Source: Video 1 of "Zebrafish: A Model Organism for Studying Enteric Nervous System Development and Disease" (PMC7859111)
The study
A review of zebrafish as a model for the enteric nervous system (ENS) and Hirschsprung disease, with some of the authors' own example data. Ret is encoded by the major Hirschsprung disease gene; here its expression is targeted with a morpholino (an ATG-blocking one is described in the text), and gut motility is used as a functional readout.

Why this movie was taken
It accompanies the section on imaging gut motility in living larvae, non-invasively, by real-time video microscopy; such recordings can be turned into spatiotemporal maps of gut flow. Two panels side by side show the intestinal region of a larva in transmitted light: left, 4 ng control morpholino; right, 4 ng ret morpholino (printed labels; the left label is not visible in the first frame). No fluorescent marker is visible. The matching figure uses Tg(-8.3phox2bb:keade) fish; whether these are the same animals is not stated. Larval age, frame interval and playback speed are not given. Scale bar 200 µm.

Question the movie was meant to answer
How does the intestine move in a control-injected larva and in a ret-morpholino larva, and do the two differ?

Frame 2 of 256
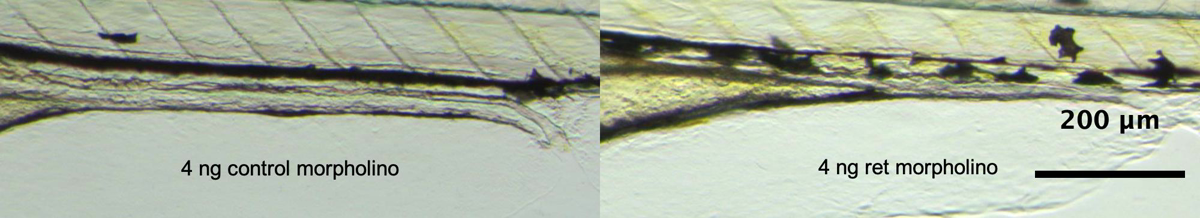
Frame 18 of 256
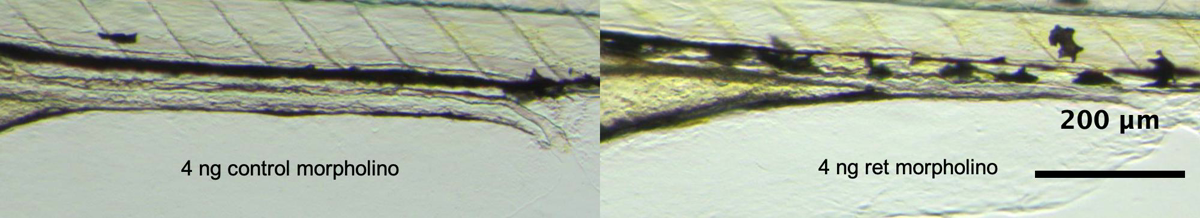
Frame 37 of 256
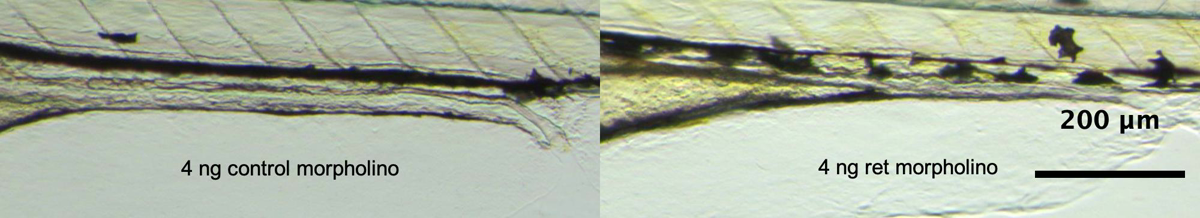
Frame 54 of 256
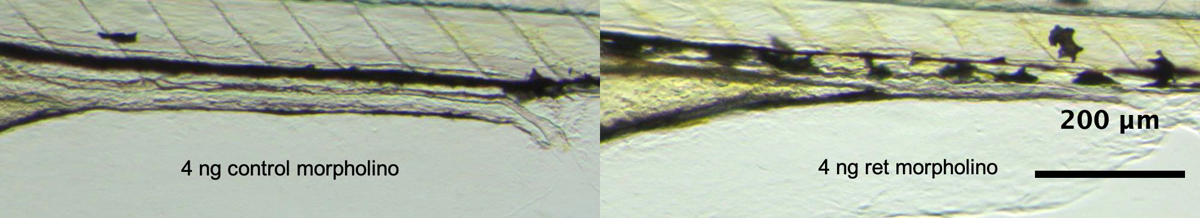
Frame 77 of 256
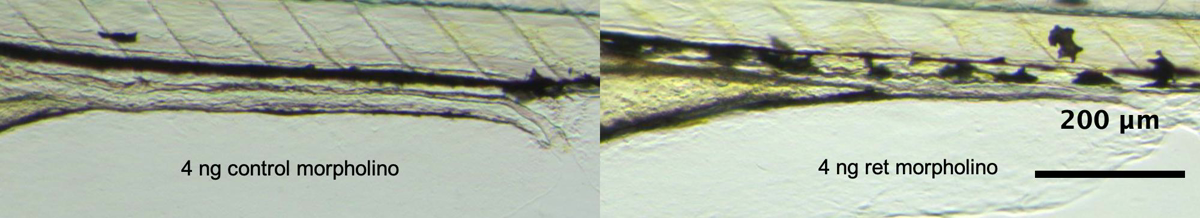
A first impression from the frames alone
The fast vent pulse is lost after ret knockdown, although it might be expected to survive or increase. The control vent folds inward about every 19 frames throughout the movie. The visible terminal gut of the ret-morpholino larva shows no pulse. In other larvae, activating neurons near the anus was reported to stop anal movements (PMC8821699, cited in the notes). If those neurons mainly restrain a muscle-generated rhythm, removing them should release the pulse rather than abolish it. The loss therefore suggests one of three things (inference): the terminal rhythm needs excitatory neurons, terminal muscle or pacemaker cells mature poorly in this larva, or the larva is delayed. The true vent may also lie at or just beyond the edge of this view.

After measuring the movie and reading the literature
Anus pulse missing in one neuron-poor fish larva
In one control larva the anus twitched 12 times in 256 frames while in one ret-knockdown larva no twitch was measurable, but nearly that whole gut is still and may be less mature, so the movie cannot show that nerves drive the twitch.

What is untested comes first. The movie has one control and one ret-morpholino larva, of unstated age, with no neurons imaged or silenced. It can show whether a vent pulse is present, not why it is absent.

The control pulse is real, local and regular. After trunk drift is removed, the terminal gut moves with a period of 19.5 frames: 12 pulses, 19.6 ± 1.7 frames apart, confined to the last 70-90 px before the opening. It is not quite continuous. No pulse follows frame 230, while slow motion is strong in the distal gut.

In the ret larva no such rhythm is measurable: band power over flanks is 0.86, against 13.5 in the control vent. A printed scale label covers part of the ret fold, so I repeated the test with 30 label-free blocks. The best scored 2.47, within the range of muscle noise (99th percentile 2.83). The control waveform injected at 0.2 px was recovered in six of six settings; at 0.1 px one of six was missed. The typical control block moves 0.35 px. Tissue under the label is untested. The gut wall and fin notch are visible near the edge, so the vent is probably in view.

The interpretation goes further than this. The ret gut is still nearly everywhere, with only slow proximal motion left, so the vent is not singled out. The source paper already plots absence of bowel movement in what the pigment pattern shows is this ret larva, and ret mutants are known to lose most gut waves. Its control panel stops before the vent, and the vent pulse is not discussed in the text read.

The expectation of survival comes from PMC8821699, where activating two neurons arrested an anal rhythm of 7.7 cycles/min. That shows some neurons can inhibit; it does not predict the effect of losing all, excitatory ones included. Mouse sphincter rhythm survives nerve block, which leaves the question open in fish.

Immaturity or malformation is an equal rival. Ret yolk reaches closer to the vent (about 250-290 px against 480 px) and no open anal canal is seen (by eye). I could not measure gut thickness reliably. I give immaturity 40%, direct neuronal need 37% and poor view 13%, as judgements. Stage-matched mutants with the vent fully framed, plus acute silencing, would decide. What is left as new is one unmeasurable anal rhythm in one morphant.

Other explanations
(1) Direct loss of neuronal drive (37%, inferred). For: ret and sox10 mutants lose gut waves. Against: mouse anal-sphincter rhythm is TTX-resistant (PMC10844222, PMC7316801). Needed test, not possible here: acute silencing.

(2) Immature or malformed terminal gut (40%, inferred). For: more retained yolk, no open canal seen. Against: similar segment spacing, both pigmented, age unknown, yolk varies between individuals, gut thickness not measurable. Needed test: stage-matched and delayed controls.

(3) Vent hidden or out of view (13%). For: the label covers part of the fold in every frame viewed except 122, and the fin notch is 20-25 px from the edge. Against: the gut wall can be followed to x about 540-545 and the notch is at about 575 of 600; 30 label-free blocks, including the area beyond the label, show nothing above muscle noise; the control rhythm spreads 70-90 px along the gut.

(4) Noise or poor sensitivity (<5%). Injection recovers 0.2 px in six of six settings, 0.1 px in five of six.

(5) Dead larva (<3%). Fast frame-to-frame change continues along vessel-like bands, suggesting blood flow (inference).

(6) Different frame intervals in the two panels. Not stated; no 6-40-frame rhythm in the ret terminal gut.

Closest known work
Nearest, opened: PMC8821699. In normal larvae the anus moves rapidly at 7.7 ± 1.5 cycles/min (n=3) and activating two nearby neurons arrests it; slower movements run at 1.4-1.7/min at 4-7 dpf. Same: a fast local anal rhythm. One pair of large proximal movements here is about 93 frames apart, about 4.7 vent cycles, like the published ratio of 4.5-5.5 (one interval only). Differs: no ret loss.

PMC5130169, opened: ret mutants almost lose anterograde waves at 7 dpf, yet bulb motility becomes nearly continuous; cites sox10 mutants; warns that MOs may cause delay. No vent readout in passages read.

PMC10844222 and PMC7316801, opened: mouse internal anal sphincter rhythm is largely nerve-independent.

PMC8874353 and PMC10245550, opened: chick cloacal contractions follow hindgut waves and stop when the cloaca is separated.

PMC8372947, opened: ret MO at 0.5-1 ng; no vent data in passages read.

Left as new: only that the fast anal rhythm was unmeasurable in one 4 ng ret morphant.

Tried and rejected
Drift as the source of the control rhythm: rejected, it stays local after registration. Hidden weak ret pulse: not found, in label-free blocks with a working injection control. My first injection test included label pixels and was replaced; at 0.1 px SD a narrow horizontal pulse would be missed. Slow ret vent variation (about 50 frames): small, irregular and contaminated by frame 122; not read as a pulse. One-to-one driving by gut waves, as in chick: not supported by 12 pulses against far fewer slow movements, although the final pause coincides with distal slow motion, so some interaction is possible. Gut thickness: profiles gave no clear ret dorsal border, so my earlier 'half as thick' is withdrawn. Propagation speed: phases ambiguous in sign. Frame rate: not established; 2.5 frames/s would match the published anal rate but is a guess.

